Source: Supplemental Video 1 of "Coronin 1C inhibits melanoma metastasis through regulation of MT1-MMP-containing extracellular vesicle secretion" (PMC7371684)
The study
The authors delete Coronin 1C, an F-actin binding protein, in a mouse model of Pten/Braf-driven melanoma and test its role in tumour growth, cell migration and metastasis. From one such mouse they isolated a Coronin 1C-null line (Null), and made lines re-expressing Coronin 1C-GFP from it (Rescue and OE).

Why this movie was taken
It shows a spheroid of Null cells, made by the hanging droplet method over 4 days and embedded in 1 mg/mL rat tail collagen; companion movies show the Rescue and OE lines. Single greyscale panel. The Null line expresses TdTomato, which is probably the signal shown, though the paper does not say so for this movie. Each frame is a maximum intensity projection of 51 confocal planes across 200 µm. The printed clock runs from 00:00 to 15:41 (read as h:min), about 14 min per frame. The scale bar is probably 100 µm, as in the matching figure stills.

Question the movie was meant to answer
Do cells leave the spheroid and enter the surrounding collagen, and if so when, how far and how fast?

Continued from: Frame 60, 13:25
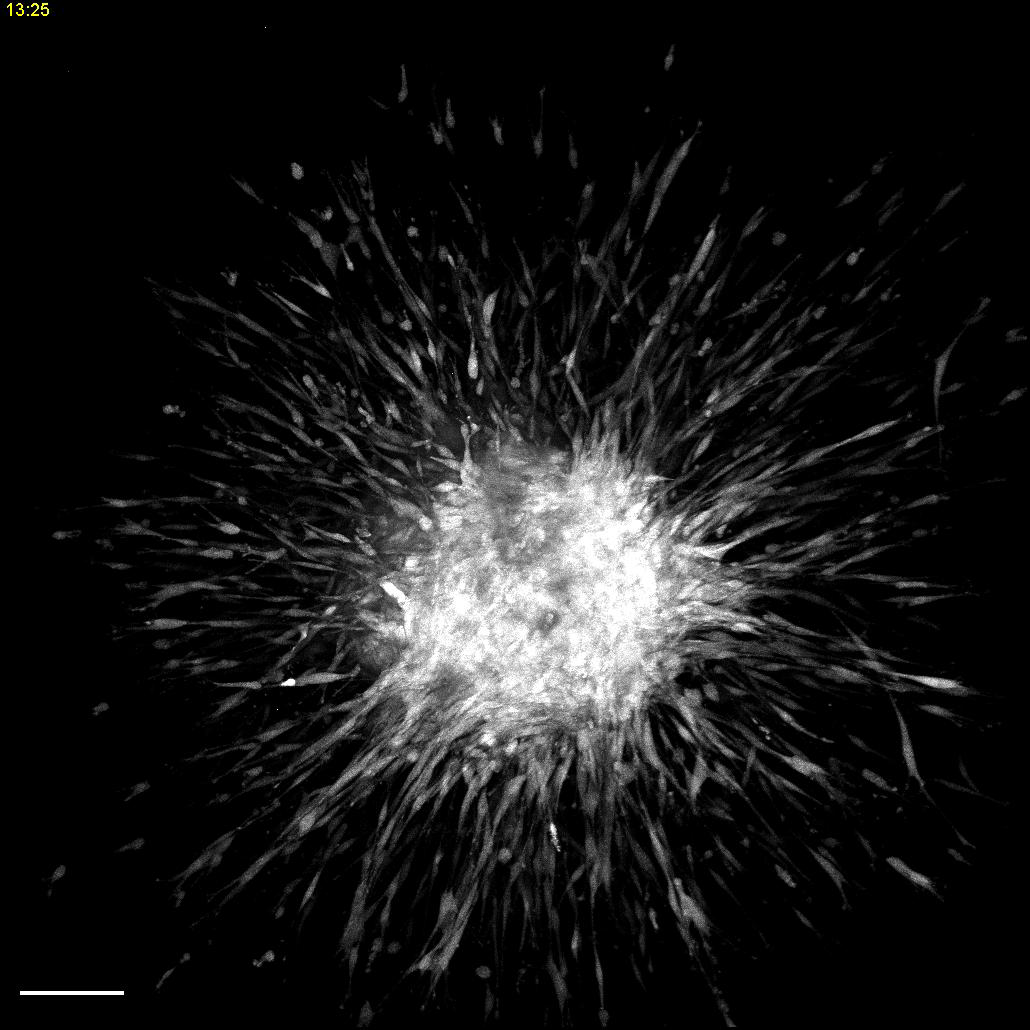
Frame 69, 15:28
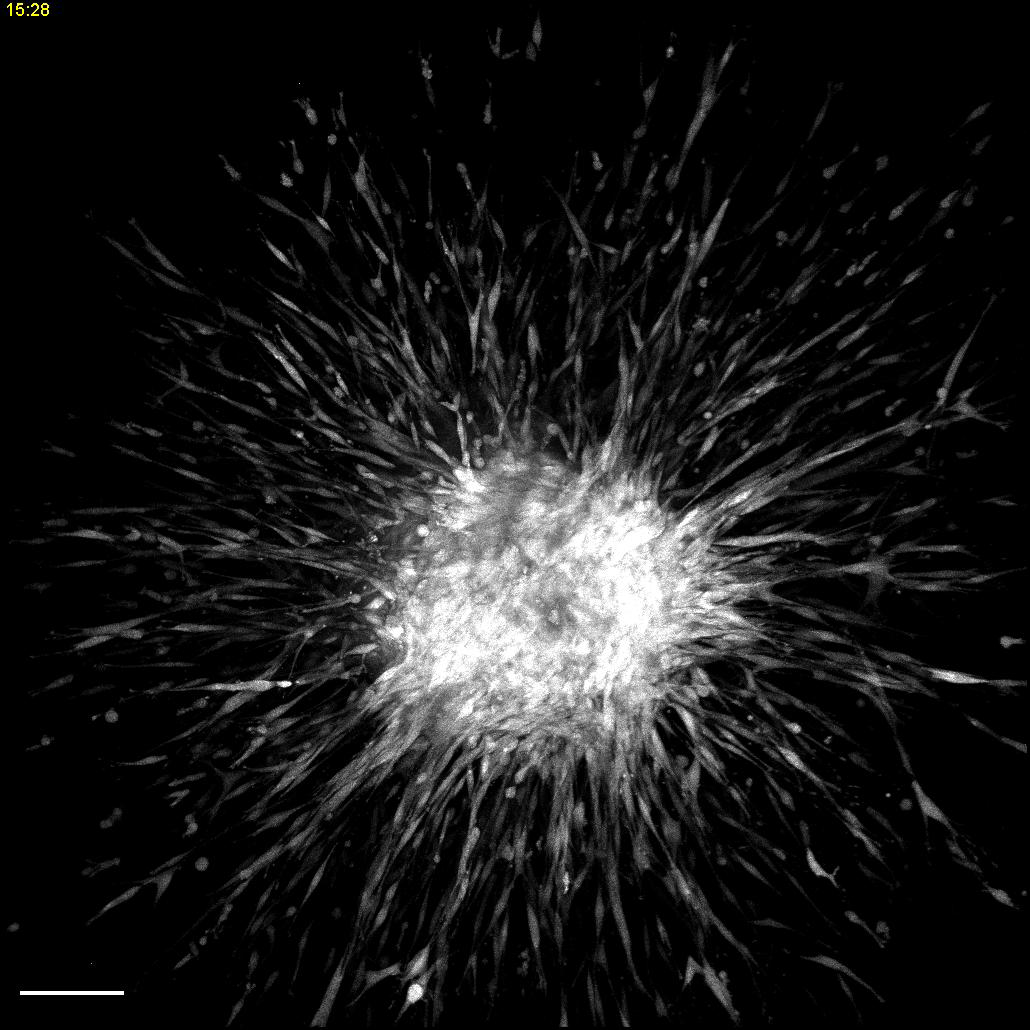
Coronin 1C-null cells are still invading as the movie closes, at about the rate of the previous two hours: the corona's front gains another 35–40 µm around most of the rim and 60–90 µm on a few sides. Leaders now reach roughly 300–450 µm from the original margin, a minimum since others have left the field, while the dense core hardly shrinks.

On the upper flank, a long spindle covers about 85 µm (near 40 µm/h). From 13:52 a second, brighter body shows at its tip, so this is probably two cells moving in file. The outermost upper cell gains only about 10 µm and rounds up by 15:14.

The cell that forked its front keeps one branch and its body follows about 40 µm along it, but by 15:14 its front forks again, so choosing a path is a repeated step and not a final commitment. The former star-shaped cell gains little at its front but draws in its long rear, while a many-armed cell arrives beside its rear. The bright spindle nearby mainly lengthens its front, about 50 µm.

The beaded cell on the lower side dims while moving about 50 µm outward, so moving neighbours may be carrying or engulfing it, or part of it still lives. A bright spindle near the lower front rounds up between 15:14 and 15:28 and could be dividing or dying.

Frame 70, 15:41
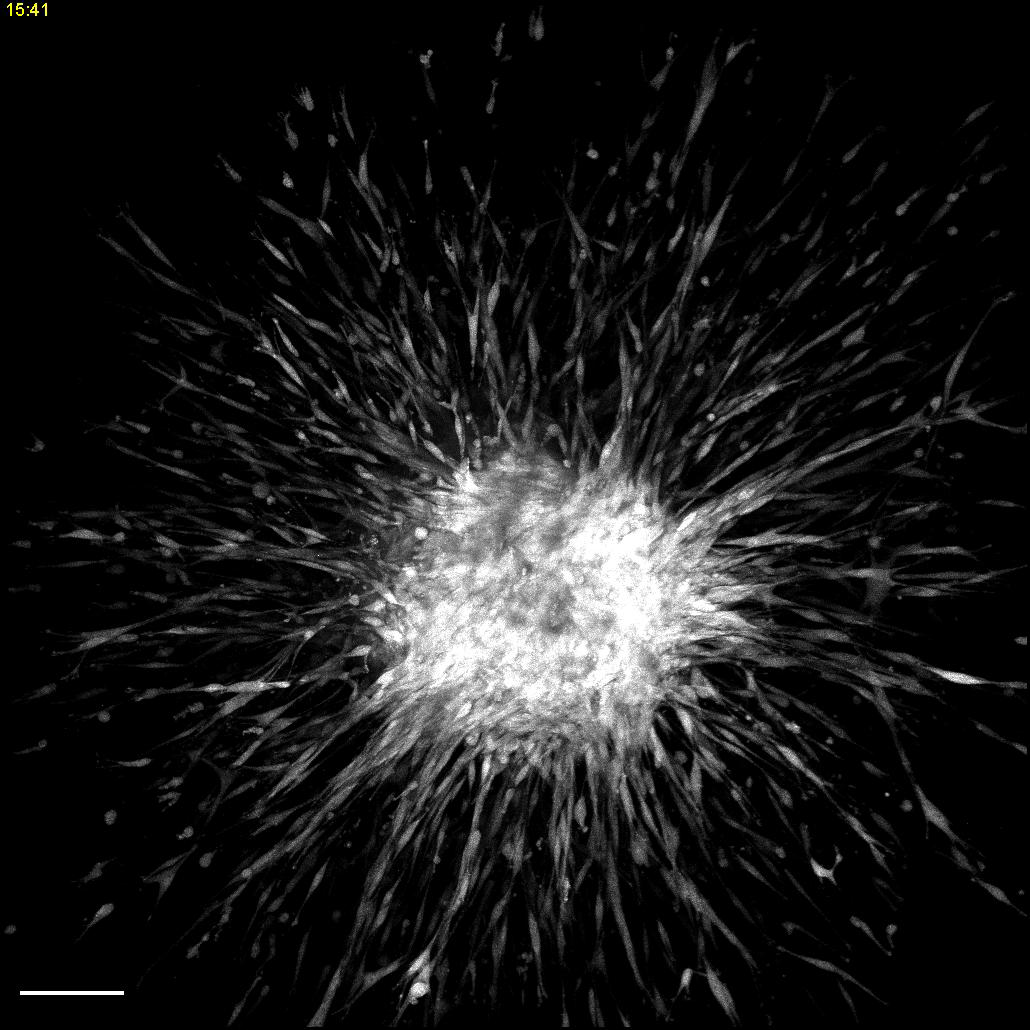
Coronin 1C-null cells are still invading in the last interval, with no sign of a plateau, though about 13 minutes is too short to give a rate. On the upper flank, the leading cell of the pair moving in file turns aside and stands clear of the pale cell behind it, whose own front moves up. Followers and leaders can therefore part, so this is not firmly joined collective invasion. The former star-shaped cell bends its front outward by about 15–20 µm, while the many-armed cell beside its rear drives one arm forward by about 35 µm, far more than its others, and may be settling on a dominant front.

The rounded lower cell dims slightly and now has small knobs along one side. These could be blebs of a dying cell or of a cell entering mitosis, so its fate stays open.

The dense core is essentially unchanged and remains a reservoir. Overall, null cells probe from the start, separate within the first two hours, and reach 300–450 µm. Followed pioneers often travel at 30–40 µm/h, while the corona as a whole widens more slowly, near 20–25 µm/h. Coronin 1C is therefore dispensable for invasion here; this movie alone cannot show whether its loss changes the speed.

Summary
Coronin 1C-null melanoma cells begin as a cohesive, smooth-rimmed spheroid and become a radial corona of mostly individual invaders. At 00:00 rim cells already extend thin processes, and one body appears to lie outside. Free cells are clear by 01:35, outgrowth surrounds most of the rim by 03:11 and all of it by 07:16. Cells stretch, grip and pull in stop-and-go cycles. Many travel as spindles, sometimes in file, probably along collagen fibres aligned by traction or tracks opened by leaders; collagen itself is not visible. Some round up and slip back, one of them recovering. A few break into beads and probably die, including one body from the early leader. The longest-tracked pioneer rounds up and resolves into two bodies by 08:25, probably by division.

The core loses ground unevenly. Its tapered end dims first (mostly before 06:08), then frays and turns from margin-parallel to radial cells, drawing in 60–75 µm over the movie. The shoulder opposite the early leader draws in by about 50–65 µm. Elsewhere dense outgoing cells hide the edge. The core still holds many cells at 15:41, while the corona keeps advancing.

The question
Yes: null cells leave the spheroid and enter the collagen, from the first two hours and without a plateau by 15:41. Followed pioneers often move at 30–40 µm/h, one near 70 µm/h. The corona's leading parts advance more slowly, about 20–25 µm/h on average and fastest at 09:19–11:22, to about 315 µm, with the farthest cells near 450 µm. Cells leave the field and depth is projected, so these are minima; tracks are few and the scale is assumed.

The companion movies suggest that Coronin 1C restrains invasion here. If every bar is 100 µm, at about 15 h the leading tenth of the front lies about 100 µm out in both Rescue and OE, against about 315 µm in Null, and the area covered by invaders is some 7–14 times smaller. Rescue cells also start later. This is one spheroid per line, with a smaller start in OE and different brightness, so it is suggestive only. The direction is opposite to gastric cancer, where coronin 3 (Coronin 1C) promotes invasion and MMP-9 (PMC3522055).

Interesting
1. Null spheroids with MT1-MMP knocked down, in two companion movies, invade little (front about 80–100 µm at 15 h). The fast invasion may depend on collagen digestion by this protease. Confidence: moderate, because those spheroids begin at only about 190 µm and no control shRNA movie is given. Test: size-matched spheroids, control shRNA and re-expression, with cleaved-collagen staining.

2. Cells whose arms compete make little progress and advance once one front dominates (the star-shaped cell), but the forked cell forks again by 15:14. In fibroblasts, losing Coronin 1C misplaces Rac1 and makes cells shunt back and forth (PMC4179493); many null melanoma cells still keep one direction, perhaps because collagen fibres guide them. Confidence: low to moderate. Test: measure branch lifetime against displacement in Null, Rescue and OE cells, with Rac1 sensors and imaged collagen.

3. Compact, rounded cells lie ahead of many spindles at 09:19. Some may use a low-adhesion, amoeboid-like mode, but the tracked pair probably came from division. Confidence: low. Test: 3D tracking with nuclear and death markers, plus ROCK or protease inhibition.

4. The core recedes mainly at the tapered end and its shoulder opposite the early leader. Local cohesion, tension or collagen structure could favour departure there; a change in imaged depth could mimic it. Confidence: moderate for the recession, low for cause. Test: many spheroids with nuclear counts, collagen reflection imaging and laser cuts.

